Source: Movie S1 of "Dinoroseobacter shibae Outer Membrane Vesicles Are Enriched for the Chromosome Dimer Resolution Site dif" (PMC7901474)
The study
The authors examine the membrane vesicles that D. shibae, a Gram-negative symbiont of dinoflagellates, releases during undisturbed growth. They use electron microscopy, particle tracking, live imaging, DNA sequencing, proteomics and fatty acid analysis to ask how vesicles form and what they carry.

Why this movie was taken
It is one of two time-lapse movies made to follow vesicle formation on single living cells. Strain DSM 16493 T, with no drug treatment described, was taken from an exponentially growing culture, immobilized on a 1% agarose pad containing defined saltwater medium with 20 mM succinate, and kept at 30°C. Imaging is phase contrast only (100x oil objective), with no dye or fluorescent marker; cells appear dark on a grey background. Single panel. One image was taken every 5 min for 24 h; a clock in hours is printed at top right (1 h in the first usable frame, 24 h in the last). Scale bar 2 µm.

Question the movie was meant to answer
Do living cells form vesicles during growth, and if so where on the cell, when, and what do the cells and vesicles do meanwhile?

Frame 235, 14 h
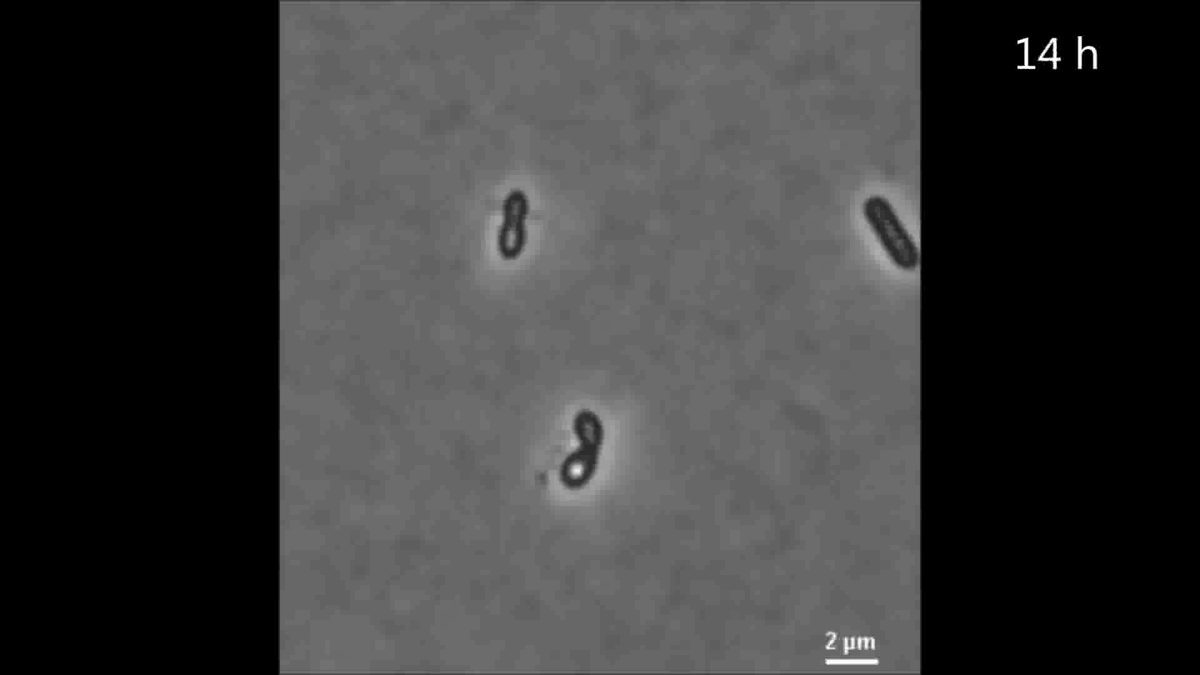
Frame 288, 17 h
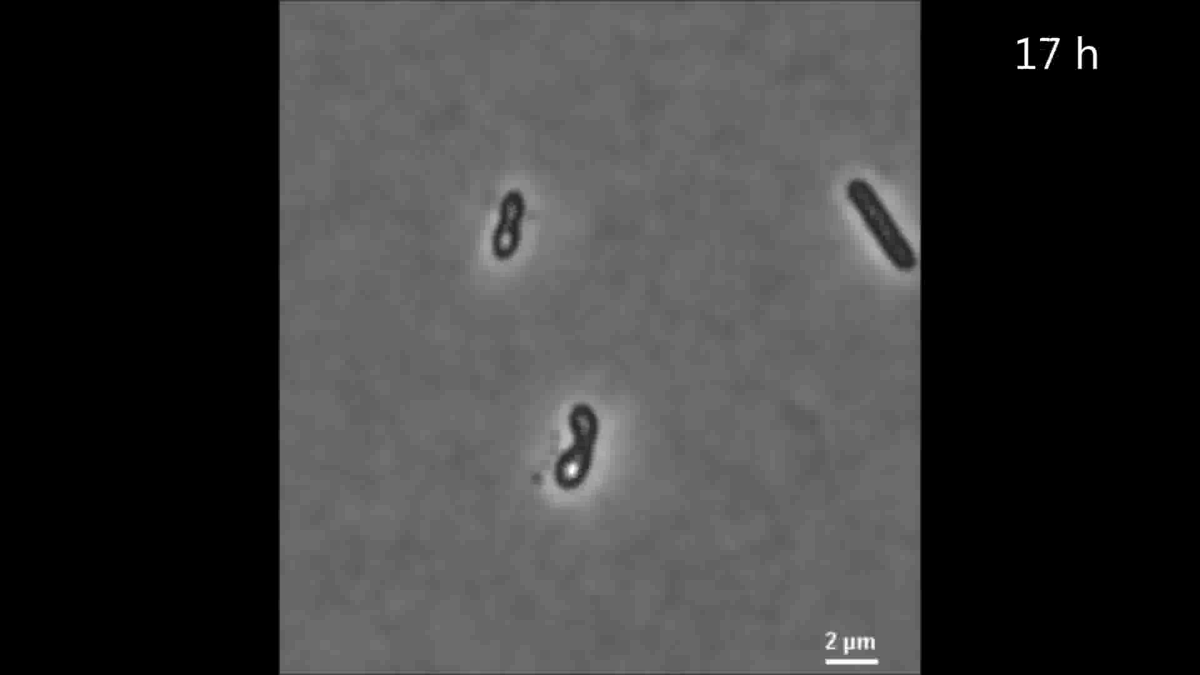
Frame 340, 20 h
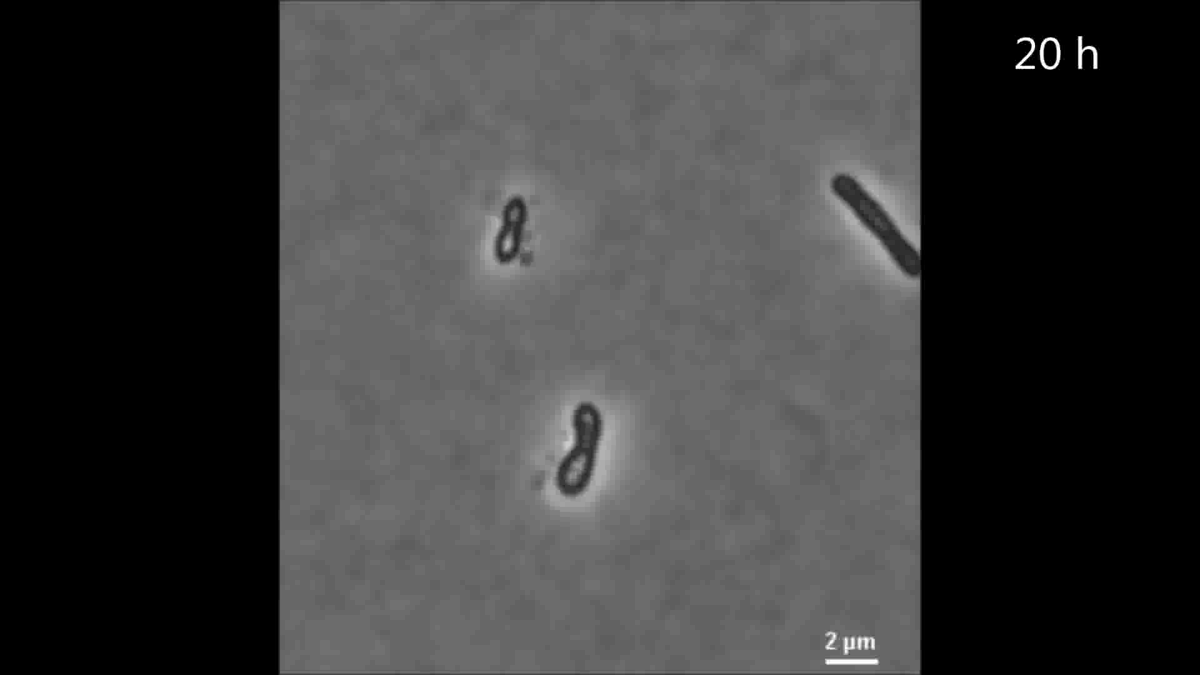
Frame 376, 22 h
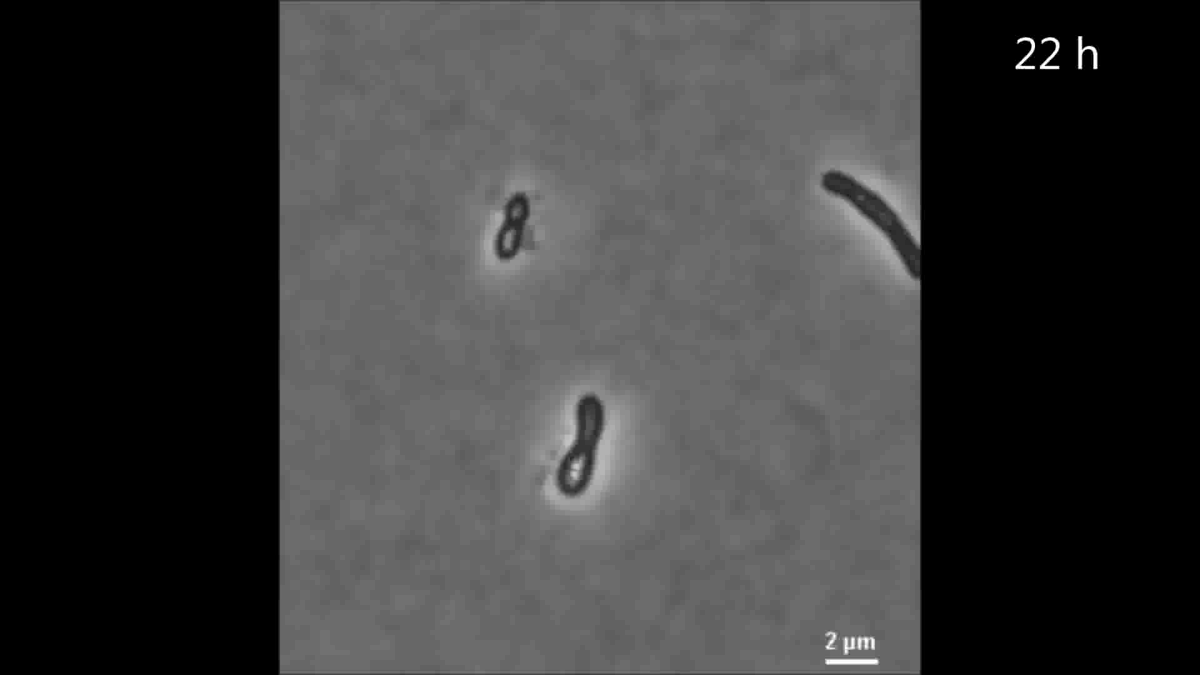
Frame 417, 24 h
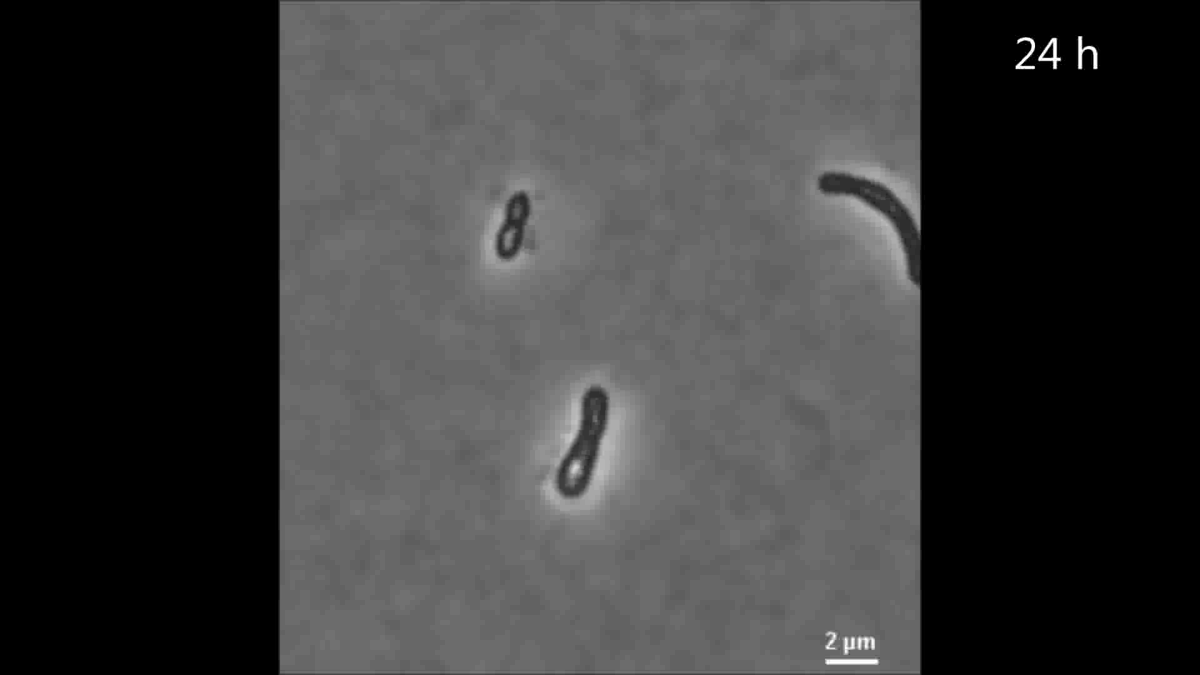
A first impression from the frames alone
A deeply constricted cell resumes elongating and its waist becomes shallower instead of separating. Seen: this cell pinches from about 5 h, nearly stops growing from about 8 to 14 h, then lengthens from about 3.0 to about 4.5 µm while the neck becomes shallower relative to the two halves and the bend straightens. Established: constriction in Gram-negative bacteria normally ends in septum closure and wall cutting. Inference: an unfinished septum may have been abandoned and the junction remodelled by new side-wall synthesis, leaving one reconnected cell. Chromosome DNA trapped in the septum, such as an unresolved dimer, could block closure. Straightening, focus and tilt could exaggerate the change in waist depth, but not the large gain in length.

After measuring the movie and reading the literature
Partly pinched bacterium grows on instead of splitting
One bacterium whose waist had pinched to about two thirds of its body width stopped pinching, grew slowly for hours while vesicles appeared beside it, then became about half again as long with a slightly wider and longer waist, and it had not visibly split by the end of the movie, although the paper says division was completed.

What could not be tested comes first: phase contrast shows neither whether the two halves share cytoplasm, nor where wall is inserted, nor where the DNA is. The cause is therefore open.

What is seen is one D. shibae cell that starts to divide and does not finish. Its neck narrows from 0.84 to about 0.64 um, roughly two thirds of its body width, by about frame 130, then stalls. Elongation falls about fourfold, to 0.05 um/h, without stopping, and recovers to 0.19 um/h; per unit area only half the earlier rate returns. From about 14 to 24 h it goes from 2.98 to 4.43 um and has not visibly separated in the last frame.

Whether the waist reopens is less certain. The inscribed circle at the waist rises from 0.555 to 0.675 um, while that of a constricted, non-growing neighbour in the same frames is unchanged. The waist lengthens from 0.57 to 0.96 um. But the gain is 2-3 pixels, smaller at a stricter threshold, and only 0.03 um relative to the start of the stall. Meanwhile the cell straightens and its lower lobe loses sharpness, and much of the ratio change comes from the upper half thinning.

Of five constricted cells measured in two movies, two stalled and grew on, two stayed constricted with little growth, and one divided. The dividing cell is the positive control: its neck closes from 0.86 to 0.17 um and two objects appear in about two hours, even at this movie's pixel size. The second stalled cell, in S2, counts against reopening: its neck stays near 0.77 um and its waist fades because the wider half thins and the junction lengthens. It shows no pause and no noticed vesicle, so vesicles are not needed for abandonment.

The best reading is an incomplete division followed by renewed growth through the junction. Trapped DNA is one possible cause; an outer-membrane constriction fault is at least as plausible, since cenK overexpression in a related bacterium gives incomplete septa, blebs and filaments and Pal and TolB are prominent in these vesicles.

The paper reports the halt and the renewed growth, and Fig 1D shows the longer, unsplit cell, but the text says division 'was completed', which the movie does not show. No rates were measured. Stalled septa with elongation are a known kind; new here are the measurements in untreated cells and the mismatch with the text. One of the most relevant older papers could not be opened.

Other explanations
1. Constriction frozen while halves and junction lengthen, with no true re-widening (35-40%). For: the S2 cell does exactly this; the S1 change is small and depends on the baseline. Against: inscribed circle and half-depth width rise, neighbour flat.

2. Two already separate daughters joined end to end (about 20%). For: not excluded by phase contrast; both arms lengthen, 1.4 to 1.9 and 1.7 to 2.5 um. Against: waist broadens and lengthens, no gap or hinge.

3. Roll or local defocus of a bent cell as the main cause of the waist change (about 20%). For: bend 33 to 13.5 deg and lower-lobe sharpness down about 18%. Against: cannot give the length gain or a thinner upper half.

4. Division merely late, to finish after 24 h. Cannot be excluded; the waist does not narrow over the last 10 h.

5. Outer-membrane (Tol-Pal) defect instead of DNA. For: incomplete septa with blebs and filaments in R. sphaeroides overexpressing cenK; Pal and TolB abundant in D. shibae vesicles. Untested here; at least as plausible as a dimer.

6. Agarose-pad stress or the strain's ordinary elongated morphology. For: other cells in both movies also become long; wild type is known to be heterogeneous. Untested.
(Rivals overlap and do not sum to 1.)

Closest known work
Nearest opened: PMC7901474 (source; text passages and Fig 1): same cell, halt and later growth reported. Left as new: the measurements, the lack of separation against the text, the longer and possibly wider waist, and the second stalled cell in S2.

PMC10470753 (opened, passages): R. sphaeroides, a related alphaproteobacterium, overexpressing cenK: filaments, chains, incomplete septa with outer-membrane protrusions, diffuse Pal. Same: unfinished septum + blebs + elongation. Differs: engineered strain; passages read do not follow one waist backwards.

PMC5061873 (opened, passages): FtsZ-deprived E. coli filaments keep usable potential division sites. Differs: FtsZ removed, no visible constriction. It cites Addinall 1997 (title: Z ring required throughout septation and cannot reoccupy sites once constriction has begun), which I could not open.

PMC8429850 (opened, passages): midcell elongation before constriction in Caulobacter, not after a stall.

PMC4046655 (opened, passages): D. shibae heterogeneity, fission and budding; no reversal in passages read.

The D. shibae cell-division-modes paper was not found by search, and the id I tried for it did not open.

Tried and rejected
First crop missed the cell. Neck/half ratio alone rejected as evidence, because the upper half thins; replaced by absolute neck, half-depth and inscribed-circle widths. Frame-wise Spearman test dropped because frames are near-duplicates. Global focus drift rejected by the flat neighbour; local tilt not rejected. Failure to detect a closing septum at S1 pixel size rejected by resampling a real S2 division. One bad segmentation (S2 frame 70, threshold 65) ignored. A second-generation S2 cell (right daughter, frames 340-428) looks waisted and unsplit while bending, but it touches other cells and was not measured or counted. Ten searches gave no paper on the same event; two papers could not be opened.

